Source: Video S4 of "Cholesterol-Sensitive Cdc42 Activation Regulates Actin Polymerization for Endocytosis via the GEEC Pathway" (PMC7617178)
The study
The authors work on a clathrin- and dynamin-independent route by which CHO cells (line FRαTb, expressing a GPI-anchored folate receptor) take up fluid and GPI-anchored proteins. They use TIRF microscopy, which lights only about the 100 nm of cell next to the coverslip, to follow the small GTPase Cdc42 at or near the plasma membrane.

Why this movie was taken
To compare forms of Cdc42 in living cells at 37°C, expressed at levels low enough to detect single GFP molecules. Four panels, named on the opening title card: top left, wild-type GFP-Cdc42; top right, GFP-Cdc42-N17 (cannot bind GTP); bottom left, GFP-Cdc42-L61 (cannot hydrolyse GTP); bottom right, GFP-CRIB, the N-WASP domain that binds active Cdc42. White signal is GFP. The card gives 10 fps for the Cdc42 panels and 2 fps for CRIB; the legend says 12 and 2 fps, displayed at 2 fps, so panels may not share a time scale. No clock is known. The legend gives a 2 µm scale bar. A circle in the bottom-left panel was added by the authors; its purpose is not stated.

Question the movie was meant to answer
How does each GFP-tagged protein appear, move and persist at or near the membrane, and do the four differ?

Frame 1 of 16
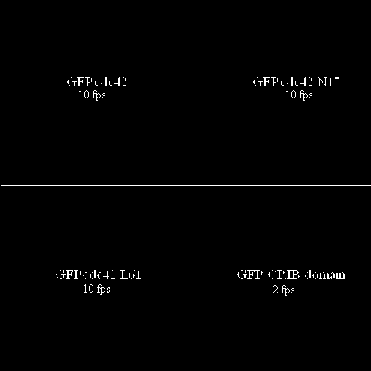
Cdc42 is a small GTPase that cycles between a GDP-bound form, largely held soluble in the cytosol by GDI, and a GTP-bound form that sits on membranes through its prenylated tail and recruits effectors such as N-WASP, which drives Arp2/3-dependent actin assembly. Exchange factors load GTP and GAPs speed its hydrolysis, so a molecule's stay at the membrane should depend partly on where it is in this cycle. In these CHO cells, Cdc42 serves the clathrin- and dynamin-independent route that takes up fluid and GPI-anchored proteins.

The four constructs probe separate steps. Wild-type Cdc42 can complete the cycle; N17 cannot bind GTP and, from other work, probably ties up exchange factors; L61 stays GTP-loaded; the CRIB domain reports endogenous active Cdc42 by binding it. If activation stabilises Cdc42 at the membrane, L61 should persist longest and N17 should be brief or rare, though TIRF would also lose a spot that bleaches or moves inward.

No cell is visible yet: this frame holds only the construct names and rates, so it says nothing about the proteins' behaviour. CRIB was sampled at 2 fps against 10 for the Cdc42 panels, so equal numbers of frames would not mean equal lifetimes.

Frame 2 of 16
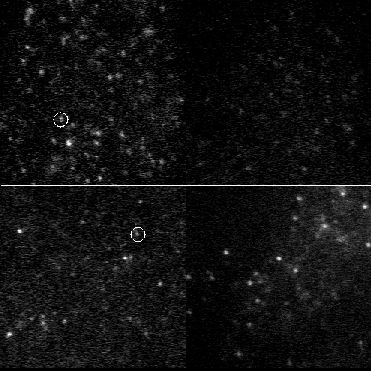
Wild-type Cdc42 is already gathered at many discrete sites at or near the adherent membrane, which fits a GTPase that is repeatedly loaded with GTP and held there. Its spots vary in brightness, but that alone does not show clusters: single GFP molecules fixed to glass in the paper's control movie fluctuate more than twofold. N17 gives only a faint, grainy signal with few distinct spots, as expected if a form that cannot bind GTP is poorly retained, though lower expression or display scaling could also do this.

L61 forms a few sharp spots over a haze, sparser than wild type. Permanent GTP loading therefore does not show up here as denser spots, but expression may differ, and one frame cannot give lifetimes. CRIB, which has no membrane anchor of its own, also forms distinct puncta over a haze that is probably cytosolic probe, suggesting local patches of active endogenous Cdc42.

Circles mark faint spots in both the wild-type and L61 cells, probably molecules to follow.

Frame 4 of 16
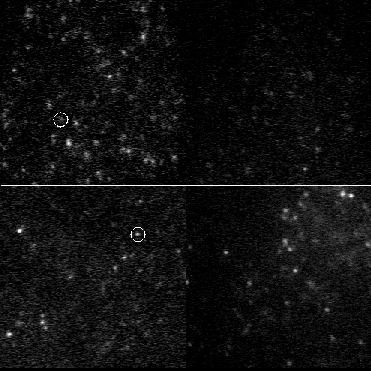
Wild-type Cdc42 is turning over at the membrane within a few frames: only about half of its spots are found at the same site one frame later. The circled spot holds through the first two frames and falls to a remnant about half as bright in the third, while the brightest spot just below it stays in place. That mix suits brief visits by some molecules alongside longer-lived or repeatedly reloaded sites. Loss of a spot could mean GTP hydrolysis and extraction by GDI, but also bleaching, diffusion or inward movement, and a mere dimming could be GFP fluctuation.

L61 keeps at least two bright spots almost immobile throughout, and its circled spot brightens rather than disappearing. Both are compatible with blocked hydrolysis prolonging membrane residence, although brightness alone does not measure it. Another L61 spot fades, so GTP locking does not hold every molecule visibly in place. N17 stays sparse, although a few faint spots recur at the same sites.

CRIB puncta partly persist and partly come and go, so patches of active endogenous Cdc42 probably turn over too. If these are consecutive exposures at the stated rates, the persistent CRIB sites last about a second, whereas the Cdc42 panels span only about 0.2 s.

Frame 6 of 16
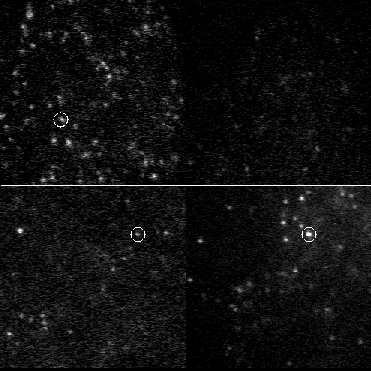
Endogenous active Cdc42 has probably become concentrated at a new site: a CRIB spot, the brightest in its cell, appears within one frame where there was none and is still there in the next. A dimmer CRIB spot appears right beside it in the same frame. Because CRIB has no membrane anchor, their abrupt arrival suggests either local GTP loading that recruits several probes, or a carrier already bearing active Cdc42 coming within TIRF range. Bound CRIB may also shield Cdc42 from GAPs and lengthen its stay. Elsewhere a pair of CRIB puncta dims, so sites are both gained and lost.

The circled wild-type spot recovers from its faint remnant to full brightness for two frames, at the same place. One GFP molecule recovering from a dim state would explain this most simply, as single GFPs on glass do the same; a second Cdc42 molecule loading at a reused site is also possible.

L61 still holds its two bright, immobile spots, while its circled spot dims in place without leaving, so its brightness fluctuates too. N17 remains faint and sparse.

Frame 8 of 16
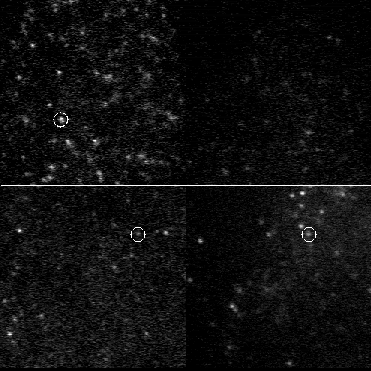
The new patch of endogenous active Cdc42 fades soon after it formed. The circled CRIB spot weakens one frame after its peak and is down to about half in the next, so its bright phase lasts about three frames, or roughly 1.5 s if 2 fps holds. Its graded fading suits several probes leaving as Cdc42 hydrolyses its GTP, but bleaching or a carrier moving inward would look similar. The CRIB spot beside it holds and a more distant one persists, so the loss is local rather than a focus shift.

Wild-type Cdc42 stays at its circled site for another two frames and brightens slightly, so the molecule or molecules there were retained, while spots around it come and go.

Even N17 shows one distinct new spot that is dimmer but still clearly visible in the next frame, so a form that cannot bind GTP can reach the membrane and stay for more than a single exposure. L61's circled spot flares and dims again in place, supporting fluctuation, while its two bright spots remain fixed.

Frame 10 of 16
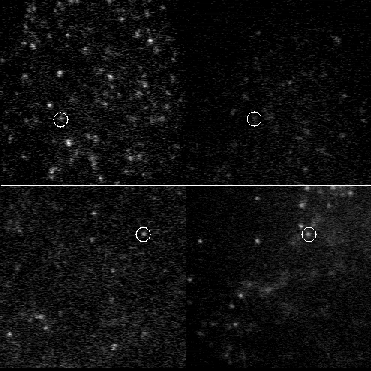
L61 shows that GTP locking does not guarantee a fixed or lasting visible stay. Its circled site empties within one frame and an equally dim spot appears about two spot widths to the side, where it brightens in the next frame. The circle follows it, so the authors probably read this as one L61 molecule hopping along the membrane, though loss of one molecule and arrival of another nearby would look the same. The other L61 spots do not shift, so the cell itself has not moved. A bright L61 spot just beyond the circled one fades out over the same two frames, and one of the two steady spots drops to less than half within a frame but remains, as if one of two GFPs had bleached or gone dim.

Wild-type Cdc42 dims at its circled site to about half its earlier brightness over two frames without leaving, while two neighbouring spots just above stay put. Fluctuation of one GFP fits this better than GTP hydrolysis and GDI extraction, which should remove the spot.

Endogenous active Cdc42 probably gathers at fresh sites, since two CRIB puncta appear in the last frame, and the circled site weakly regains signal after fading. N17 remains sparse; its new circle holds only a faint, diffuse smudge, perhaps a molecule arriving.

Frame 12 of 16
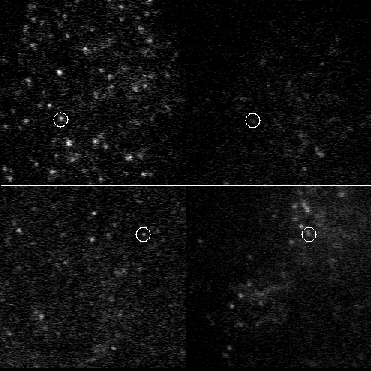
Wild-type Cdc42 remains at its circled site: the dimmed spot strengthens over two frames into a clear punctum. The bright spot just below dims and recovers in place as well, so GFP fluctuation can account for much of this apparent reloading.

N17 now shows a molecule on the move. The smudge in its circle sharpens into a spot for one frame, slightly displaced, then dims to a weak signal at the same place, and the circle has shifted with it. A faint, wandering signal fits a form that touches the membrane without being held there by effectors. Elsewhere in the cell, two brighter N17 spots appear side by side and stay for both frames, so N17 is not uniformly brief.

Endogenous active Cdc42 flares again at the circled CRIB site, for one frame, then dims by more than half, suggesting repeated activation there, although a fluctuating probe could do the same. The two fresh CRIB puncta have already vanished, while two others persist.

L61's circled molecule dims at its new position without further displacement, so the earlier jump was a single step rather than steady sliding. Elsewhere a dimmed L61 site becomes bright again, and a close pair lasts one frame. L61 cannot hydrolyse GTP, so such losses need another cause.

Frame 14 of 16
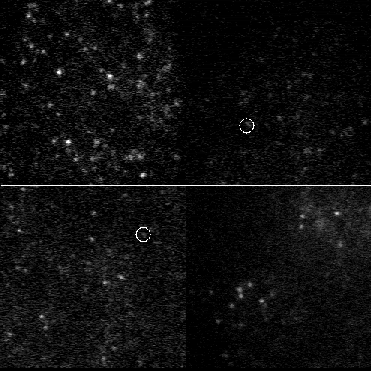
Wild-type Cdc42 leaves its circled site abruptly this time: the punctum is clear in one frame, gone in the next, and no longer marked in the third. That one-step loss suits a single GFP dissociating, bleaching or blinking, and single GFPs on glass in the control movie vanish just as abruptly. The two brightest spots nearby hold their places and another site strengthens.

N17's circled molecule drifts on. Its faint, blurred signal is followed by the circle in small steps, about two spot widths in all since it was first marked, roughly half a second earlier. This is what diffusion along the membrane would look like for a form not held in place by effectors. The two brighter N17 spots seen elsewhere weaken but leave signal at that site.

L61's circled spot dims to a faint remnant without quite disappearing, and L61 also appears at new sites, two of which remain for the second frame.

Endogenous active Cdc42 keeps redistributing: the circled CRIB patch is lost, two puncta in the other cluster persist for about a second at 2 fps, and a new one there strengthens.

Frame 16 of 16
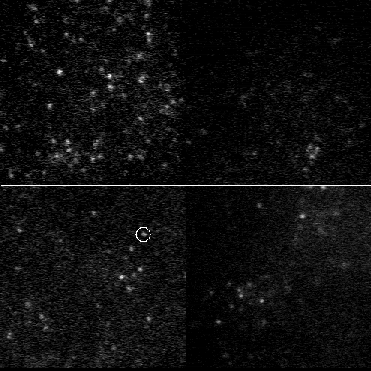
L61 recovers at its circled site: the faint remnant becomes a bright spot within one frame and stays, a little dimmer, in the next. The position has not changed, so one GTP-locked molecule whose GFP fluctuates would explain it, though a second molecule could have landed there. L61's mark alone lasts to the end, which fits longer residence without proving it. One central L61 spot stays put throughout, and several new ones appear near it.

Wild-type Cdc42 remains mixed: one bright spot near the cell's lower edge vanishes in a single frame, while others hold their places. N17 brightens into a ring-like patch over two frames, at the site where two of its spots had gathered a few frames before. It could be several dim molecules or an internal membrane near the coverslip, so lack of GTP binding does not exclude local accumulation. Beside it, one N17 spot still sits where it has been since the start.

Endogenous active Cdc42 still turns over, as CRIB puncta fade in one cluster while a few persist for about a second at 2 fps. Overall, N17 is rarer and less often held in place than the other Cdc42 forms, whereas wild type and L61 differ more in abundance than in any lifetime measurable from so few frames.

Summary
Cdc42 visits the adherent membrane in local stays, with GTP loading expected to favour retention and hydrolysis to favour release. If frames 2–16 are consecutive, the Cdc42 panels cover about 1.4 s at 10 fps (1.2 s at 12) and CRIB about 7 s at 2 fps.

Wild-type Cdc42 occupied many sites throughout, two of them in every frame. Its circled spot dimmed at frame 4 and around 9–11, recovered in place each time, and was lost in one step at 13. N17 stayed dim and sparse. Its circled molecule drifted about two spot widths (10–14), one other spot stayed fixed throughout, and a patch that began at frame 11 brightened into a ring at 15–16. L61 formed fewer, sharper spots. Two persisted in every frame, and the circled one jumped about two spot widths between frames 8 and 9.

CRIB, which reports active endogenous Cdc42, gathered at its circled patch for about 1.5 s (bright in frames 5–7, half as bright at 8), flared again at 11, then was lost. No cargo is labelled, so uptake itself was not seen.

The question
Partly. The forms differ in appearance: at one brightness threshold, wild type shows about 48 spots per frame, L61 14 and N17 4, with CRIB puncta over haze. Most spots stay put or come and go; N17's circled molecule diffuses.

Persistence differs less clearly. A spot was found at the same site one frame later in 56% of cases for wild type, 61% for L61 and 39% for N17, and four frames later in 30%, 39% and 19%. L61 and wild type overlap within error, and N17 rests on few spots. Soluble GFP in the paper's control movie scores 14%, and none after two frames, so even N17 is partly held. GFP fixed on glass scores 75%, and 62% after four frames, so bleaching and blinking probably do not explain all the turnover, if the laser power was similar. CRIB (57% after one frame, 24% after four) is sampled more slowly. The circles last longest for L61, but that track includes a jump and may join two molecules. In enterocyte-like cells, GTP-locked Cdc42 leaves about 30 times more slowly than wild type, 276 s against 9 s [PMC5359428], far beyond this movie's length.

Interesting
Wild-type Cdc42 seems to return to the same sites. Fixed platforms holding exchange factors could do this, but a single GFP on glass also dips to under half and recovers, so one fluctuating GFP is the simpler reading for the circled spot. My confidence in recurring brightness is high and in reloading low. Imaging GFP-Cdc42 in fixed cells would measure fluctuation, and two-colour Cdc42 would show whether different molecules arrive at one site.

N17 gathers into a ring-like patch. It could mark trapped exchange factor or an internal compartment nearing the coverslip. My confidence in the gathering is moderate, because it grew at one place over six frames, but in its cause low. Longer movies with membrane and endosome or Golgi markers, at varied TIRF angles, would separate these.

Active endogenous Cdc42 recurs in regional clusters: CRIB puncta fall from about ten to about three in one group, while another holds or gains slightly. The whole CRIB signal drops by nearly a third, so bleaching contributes, but it should affect both groups. Shifting zones of activation, or cell shape and adhesion, could explain the difference. My confidence is low to moderate. A CRIB mutant unable to bind Cdc42, imaged with a membrane marker and labelled GPI-anchored cargo, would test both specificity and any link to uptake.

